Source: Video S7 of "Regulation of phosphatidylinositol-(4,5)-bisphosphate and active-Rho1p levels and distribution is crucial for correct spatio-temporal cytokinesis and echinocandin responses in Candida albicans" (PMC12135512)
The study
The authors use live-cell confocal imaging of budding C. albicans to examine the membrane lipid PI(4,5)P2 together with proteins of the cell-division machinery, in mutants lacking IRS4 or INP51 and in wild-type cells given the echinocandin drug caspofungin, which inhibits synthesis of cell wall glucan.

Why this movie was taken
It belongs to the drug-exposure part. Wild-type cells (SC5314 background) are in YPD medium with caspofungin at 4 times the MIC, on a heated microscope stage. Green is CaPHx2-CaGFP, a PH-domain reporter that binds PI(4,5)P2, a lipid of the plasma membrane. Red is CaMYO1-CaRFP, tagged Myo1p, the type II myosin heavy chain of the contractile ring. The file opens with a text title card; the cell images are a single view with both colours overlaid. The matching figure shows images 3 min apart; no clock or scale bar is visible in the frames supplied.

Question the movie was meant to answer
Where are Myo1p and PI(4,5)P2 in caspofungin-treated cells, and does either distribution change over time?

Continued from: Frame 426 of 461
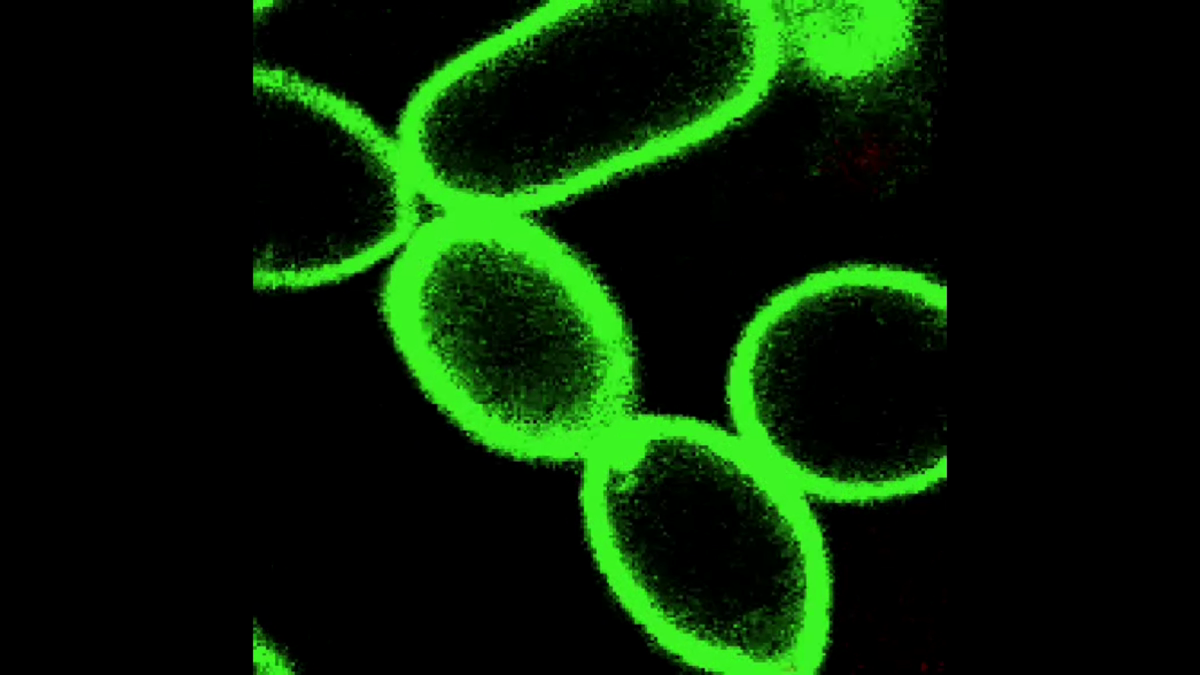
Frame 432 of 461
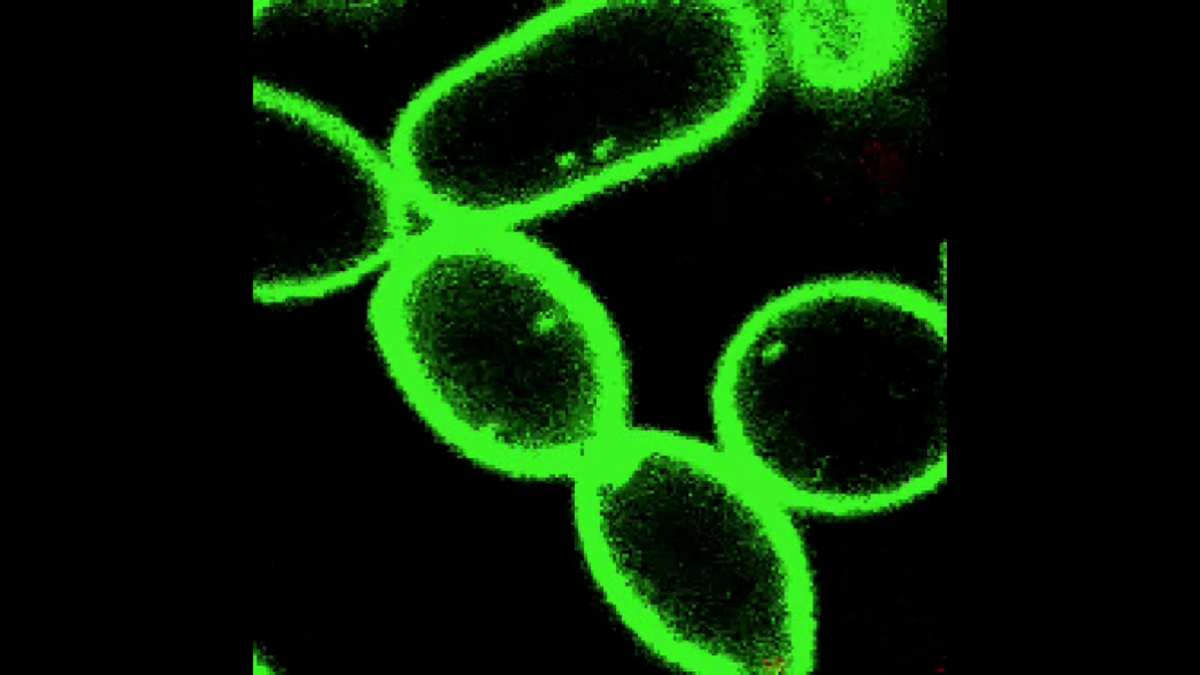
The smaller cell again shows Myo1p at its distal pole, as a faint speck just inside the PI(4,5)P2 rim where the field cuts the pole off. Its absence in the last image was therefore probably dispersal below detection or a brief loss from the focal plane, not a permanent end. Part of the focus may lie out of view, so its faintness says little about how much Myo1p is there. The return suggests this growing pole is a favoured site, but there is still no band or resolved bud neck.

PI(4,5)P2 keeps its junction bulge without visible Myo1p, while the spot at the bulge's inner edge is gone. New internal lipid spots lie close to the membrane in the larger cell, the elongated cell and the round neighbour, all without Myo1p. They are probably endocytic vesicles or infolding tips. The larger cell's patchy rim is continuous again, so that gap was not lasting damage. The bright body beside the elongated cell now shows a rim around a dimmer centre, so it may be a cell cut nearer its middle; such a focus shift could also expose the spots.

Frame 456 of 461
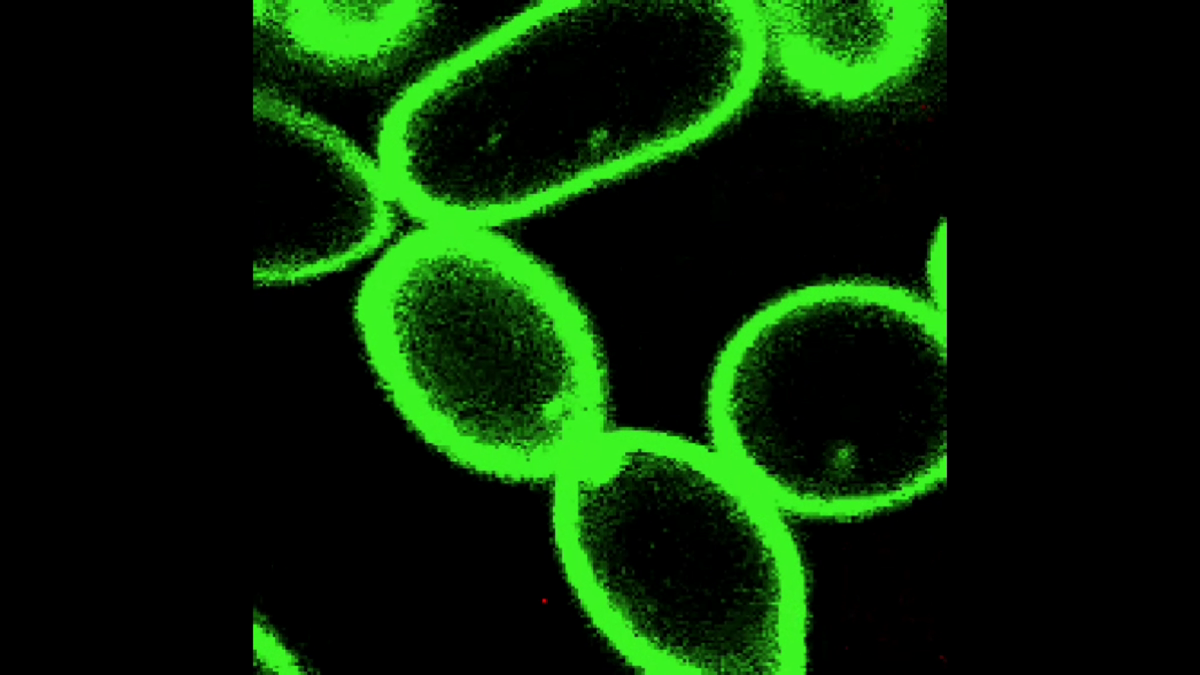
The smaller cell's distal pole remains a recurrent Myo1p site: the signal is absent in one image and back in the next as a bright focus overlapping the PI(4,5)P2 rim, cut by the edge of the field. After that only a trace shows at the very edge, then nothing, but the site has by then drifted out of the field, so these last two images do not show that Myo1p left. Repeated return near one growing pole fits local assembly and dispersal better than a cluster roaming the cell, though a focus moving in and out of plane would blink in the same way. A bud neck just beyond the field cannot be excluded.

Myo1p also appears once, at the upper edge of the field, on the lipid rim where the elongated cell touches the rounded cell at its end, so cortical foci are probably not unique to one cell.

PI(4,5)P2 keeps its junction bulge throughout, without visible Myo1p, so the patch is far more stable than the myosin focus. In the round neighbour, an internal lipid spot brightens over several images and then fades, as an infolding or endocytic structure might; new ones appear in the larger cell near the junction and in the elongated cell. None carries visible Myo1p.

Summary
Budding *C. albicans* builds a Myo1p ring at the neck, where the membrane furrows and new wall fills in behind it; wild-type buds in the companion movie also carry Myo1p at their growing tips. Caspofungin weakens this coupling by blocking glucan synthesis. If images are 3 min apart (six frames each), the cell views span about 69 min.

PI(4,5)P2 starts as a nearly continuous rim, without a Myo1p ring (frame 318). By about 6 min Myo1p is a compact focus at the smaller cell's distal cortex (330–336). By 12 min it lies at the junction with the larger cell (342), where a PI(4,5)P2 bulge forms by 15 min (348). That bulge enlarges until about 27 min (372), shrinks by 36 min (390), and persists as a small mass to 69 min (456). Myo1p is back at the distal pole by 39 min (396), stays to 51 min (420), then comes and goes there at the edge of the field. The smaller cell lengthens by about 40% over the first 45 min (318–408) and its distal pole narrows, while the larger cell keeps its size. No contractile-ring constriction is seen.

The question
The movie answers partly. Both distributions change in one cell. Myo1p shifts from distal cortex to junction and back (330–396), and PI(4,5)P2 forms an inward patch at the junction while also remaining around the membrane. The markers overlap most at 348–354, less by 372, and separate at 390–396, when the patch stays without Myo1p; later overlap is with the rim at the distal pole (402, 408, 420, 444). Their colocalization is therefore intermittent.

How abnormal this is differs between the markers. The study's wild-type Myo1p movie shows a similar route, from bud tip to neck and then to the next bud, so distal Myo1p alone is not mislocalization. The absence of a neck ring, the off-centre junction focus and the lipid bulge are the more unusual features, though one plane could miss a ring. The movie does not show that caspofungin is the cause: it has no untreated cells and the time since drug addition is unknown. Saturated rims, focus drift and the cropped pole after 420 also limit it.

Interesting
First, the smaller cell's pole advances slowly until about 372, then more than twice as fast to 408, and Myo1p arrives there at 396, after the speed-up. Myo1p may mark polarized growth or a new bud site that is already active. The lengthening is fairly certain, since the larger cell is a fixed reference; what the pole becomes is not. Z-stacks with septin and polarity markers, over a wider field, would test this.

Second, the junction PI(4,5)P2 bulge outlasts Myo1p and briefly shows a reporter-poor core (378, 384). Myosin may help start an ingrowth that excess wall material or folded membrane then maintains. The persistence is fairly certain; the mechanism is not. Chitin staining, electron microscopy and Myo1p depletion could test it.

Third, small internal PI(4,5)P2 spots come and go in several cells (348, 390, 420, 432, 456) without visible Myo1p. They may be endocytic vesicles or infolding tips. Confidence in their nature is low. Fast z-stacks with an endocytic dye and actin markers, with and without drug, would help.

